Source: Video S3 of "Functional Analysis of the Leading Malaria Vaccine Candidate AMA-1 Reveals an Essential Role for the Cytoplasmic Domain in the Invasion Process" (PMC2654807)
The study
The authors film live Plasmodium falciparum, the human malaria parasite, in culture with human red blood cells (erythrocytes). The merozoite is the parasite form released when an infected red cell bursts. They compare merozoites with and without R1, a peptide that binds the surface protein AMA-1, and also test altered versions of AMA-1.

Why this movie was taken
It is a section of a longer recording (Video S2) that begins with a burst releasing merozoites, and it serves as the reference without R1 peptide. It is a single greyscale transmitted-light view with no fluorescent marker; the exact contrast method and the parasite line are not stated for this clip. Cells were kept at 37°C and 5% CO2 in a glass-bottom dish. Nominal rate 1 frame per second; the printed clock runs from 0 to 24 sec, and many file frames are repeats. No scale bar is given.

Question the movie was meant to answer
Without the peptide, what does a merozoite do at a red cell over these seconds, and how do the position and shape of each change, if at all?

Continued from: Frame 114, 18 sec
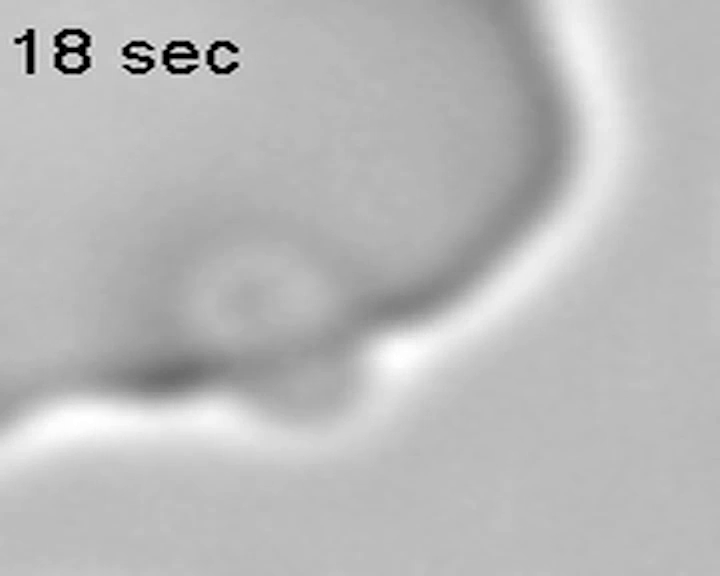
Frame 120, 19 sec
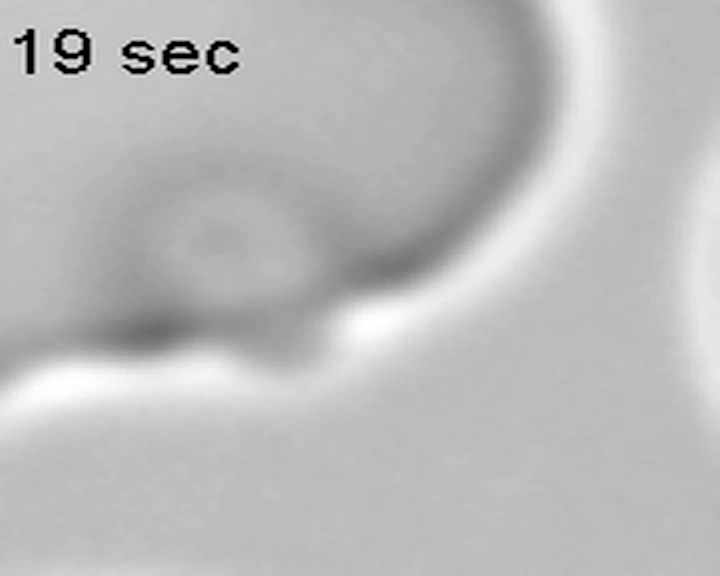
The merozoite's last external part is being drawn into the red cell, so entry is nearly finished but not yet complete. Parasite, host margin and upper flank all shift in broadly the same direction, and the neighbour comes back into view the same way, so most of the movement is shared drift. Beyond that drift, the outer bump becomes narrower and shallower between the bright shoulders, while the inner body looks broader and lies only slightly deeper. Entry is therefore still advancing, but less abruptly than in the previous second.

The host's dark margin crosses the neck more clearly, as expected if the moving junction has reached the parasite's rear and is narrowing the opening around it. In other work, the junction then closes and the vacuole pinches off from the host surface; sealing cannot be seen here. The shrinking bump favours a trailing end being pulled in over shed coat left outside, although puckered host membrane that is relaxing could also flatten like this.

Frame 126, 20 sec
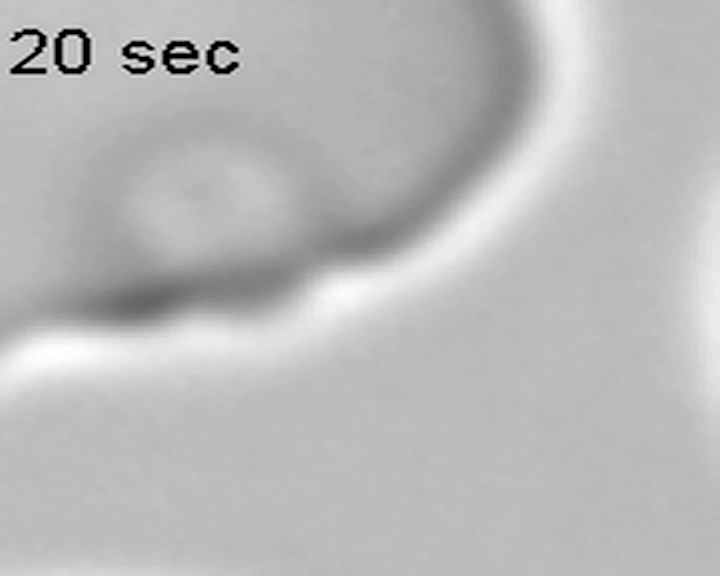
The merozoite now appears essentially inside the red cell, about seven seconds after its leading part first seemed to cross the host margin. Parasite and host shift together away from the neighbouring erythrocyte, but beyond that shared movement the outer bump collapses almost to the level of the margin and the inner body moves slightly deeper. This step is larger than the previous one, so the last part of entry is uneven.

The host's dark rim now runs as a continuous band between the parasite and the outside, leaving only a shallow kink. The moving junction has probably passed off the parasite's rear, letting the opening close and the stretched membrane relax. Membrane fission lies below this resolution, so a narrow connection could remain. The pale oval body, ringed by a dim halo, is probably the parasite in its new vacuole; the vacuole membrane itself is not resolved. The flattened bump leaves little support for bulky shed coat remaining outside.

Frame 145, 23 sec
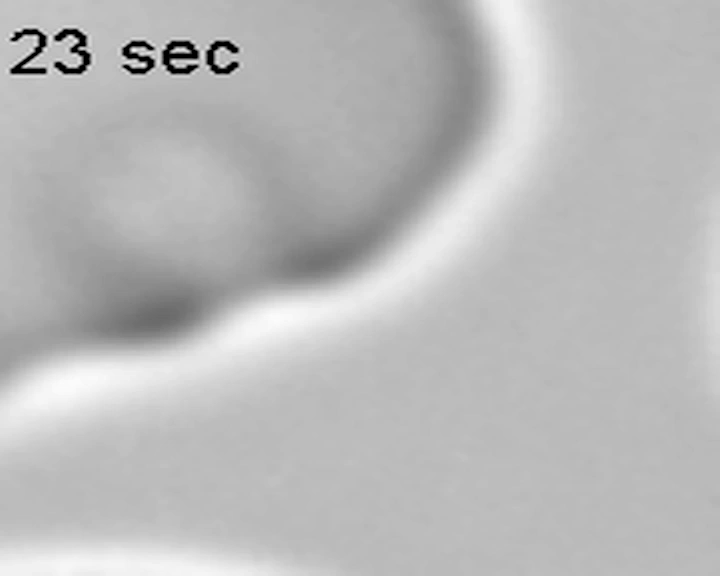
The merozoite has stopped driving inward and stays just beneath the host membrane, as expected once the junction no longer gives its motor a surface to pull against. By 21 sec the last kink smooths out and the parasite looks rounder and perhaps slightly deeper; over the next two seconds it shows no clear further advance. The host's margin then tilts and its upper flank draws inward, carrying the parasite with it, so the red cell is still flexing or rotating.

The parasite's edge blurs and its dim halo broadens by 22 sec, more likely a change in depth or focus than a swelling vacuole. The dark rim I called continuous at 20 sec has faded between two darker patches, where the pale body reaches toward the margin. That weakens my evidence for closure: a residual neck or close apposition could explain it, as could tilt. No external bump returns, so the parasite still appears internalised. In other recordings infected cells often turn spiky later; none of that shows yet.

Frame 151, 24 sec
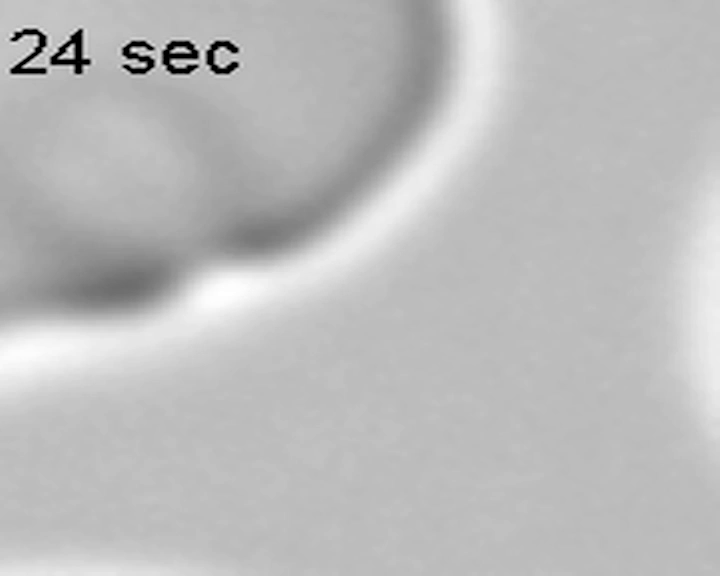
The merozoite now travels with the red cell as cargo, with no further inward drive. Parasite, adjoining margin and host flank all shift away from the neighbouring erythrocyte by roughly similar amounts, and the pale body keeps about the same depth beneath the membrane. The neighbour follows less far, so the host is drifting, with its outline unchanged over this second.

The entry site is still marked. The two dark patches lie slightly closer together, the rim between them remains interrupted, and a small kink points inward there, although the margin had looked nearly smooth at 21 sec. Puckered membrane or a vacuole still close to its closure point would fit, but tilt could exaggerate it, and sealing stays unproven.

Without R1, this merozoite spent about 13 seconds in mobile contact at this margin, after probably some 14 seconds over the cell's face in the longer recording, then appeared to enter in about seven. Other recordings average 9–13 seconds before entry and 10–11 for entry itself [PMC4344246], so entry here was somewhat quick. That fits a junction formed with AMA-1 free to bind RON proteins, though one unlabelled event cannot show AMA-1's role.

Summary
A *Plasmodium falciparum* merozoite adheres to a red cell, repositions, and then appears to push itself inside. The longer recording shows that it had probably travelled over this cell's face for about 14 seconds before reaching the margin. From 0 to about 12 sec it stayed in mobile contact there, sliding, turning and changing depth. The host mostly drifted as a whole and kept its outline, with a second merozoite moving over its face. The margin curved around the parasite at 6 and 11 sec and recovered by the next second each time; the 11 sec dent is the clearer one. At 12 sec the membrane rebounded and the bright line between the two surfaces vanished, suggesting close apposition. At 13 sec part of the parasite first seemed to lie inside, by 15 sec about half, and by 20 sec essentially all, passing through a slight waist at the host margin. It then stayed beneath the membrane to 24 sec and moved with the cell.

From other work, the waist should be the moving junction, thought to be built with AMA-1 bound to parasite RON proteins in the host membrane. The parasite's actomyosin motor pulls against it, perhaps helped by membrane wrapping [PMC4184798], and a vacuole forms around the parasite. None of these molecules, nor the vacuole membrane, is resolved here.

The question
Partly to clearly: the movie clearly shows the sequence of positions and shapes, but completed sealing and AMA-1's role are not shown. Without R1, the merozoite went from outside attachment (0–12 sec) to apparent entry (13–20 sec). It is outside at 0 and 11 sec, bridging the margin with a waist at 16 sec, and a pale oval body inside at 24 sec. Its outline varied with turning and depth before entry, then narrowed slightly at the margin during it. The red cell dented and recovered, then kept a small kink at the entry site. This is one unlabelled event. In the companion R1 clip (Video S6) a merozoite deforms its red cell strongly from about 16 sec, yet no comparable body settles inside by 48 sec. That fits a block after attachment, but compares single events.

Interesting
The host margin curved around the merozoite at 6 and 11 sec and recovered before entry. I am fairly sure of the dent at 11 sec, since it remains when the whole cell's drift is removed; at 6 sec overlap in depth is as likely. These could be reversible attempts driven by adhesion or the parasite's motor. In other work, cytochalasin D stops merozoites deforming red cells [PMC4344246], and a final recoil of the membrane comes just before entry [PMC8206130], which the rebound at 12 sec resembles. Fast three-dimensional imaging of a labelled host membrane, with a calcium reporter, would test this.

Entry looked uneven: little progress by 17 sec, a sharp step by 18, slower at 19, then another step by 20. Varying motor output or host membrane resistance could explain it, but I have low confidence at one frame per second. Faster imaging of many events, with red cells of altered stiffness, could separate them.

At 24 sec two dark patches and a small kink still marked the entry site. The membrane could be puckered, or the vacuole still connected. I am fairly sure of the mark, but not of its meaning. A membrane-impermeant dye added at intervals, or electron microscopy of events fixed at known times, would test sealing.

Over the clip the host's outlined area fell by about 9% while that of a control cell nearby stayed constant. Membrane taken into the vacuole, early shape change or tilt could each contribute. The longer recording shows the cell turning spiky about 35–40 seconds after entry. Volume and surface measurements in three dimensions would separate these causes.

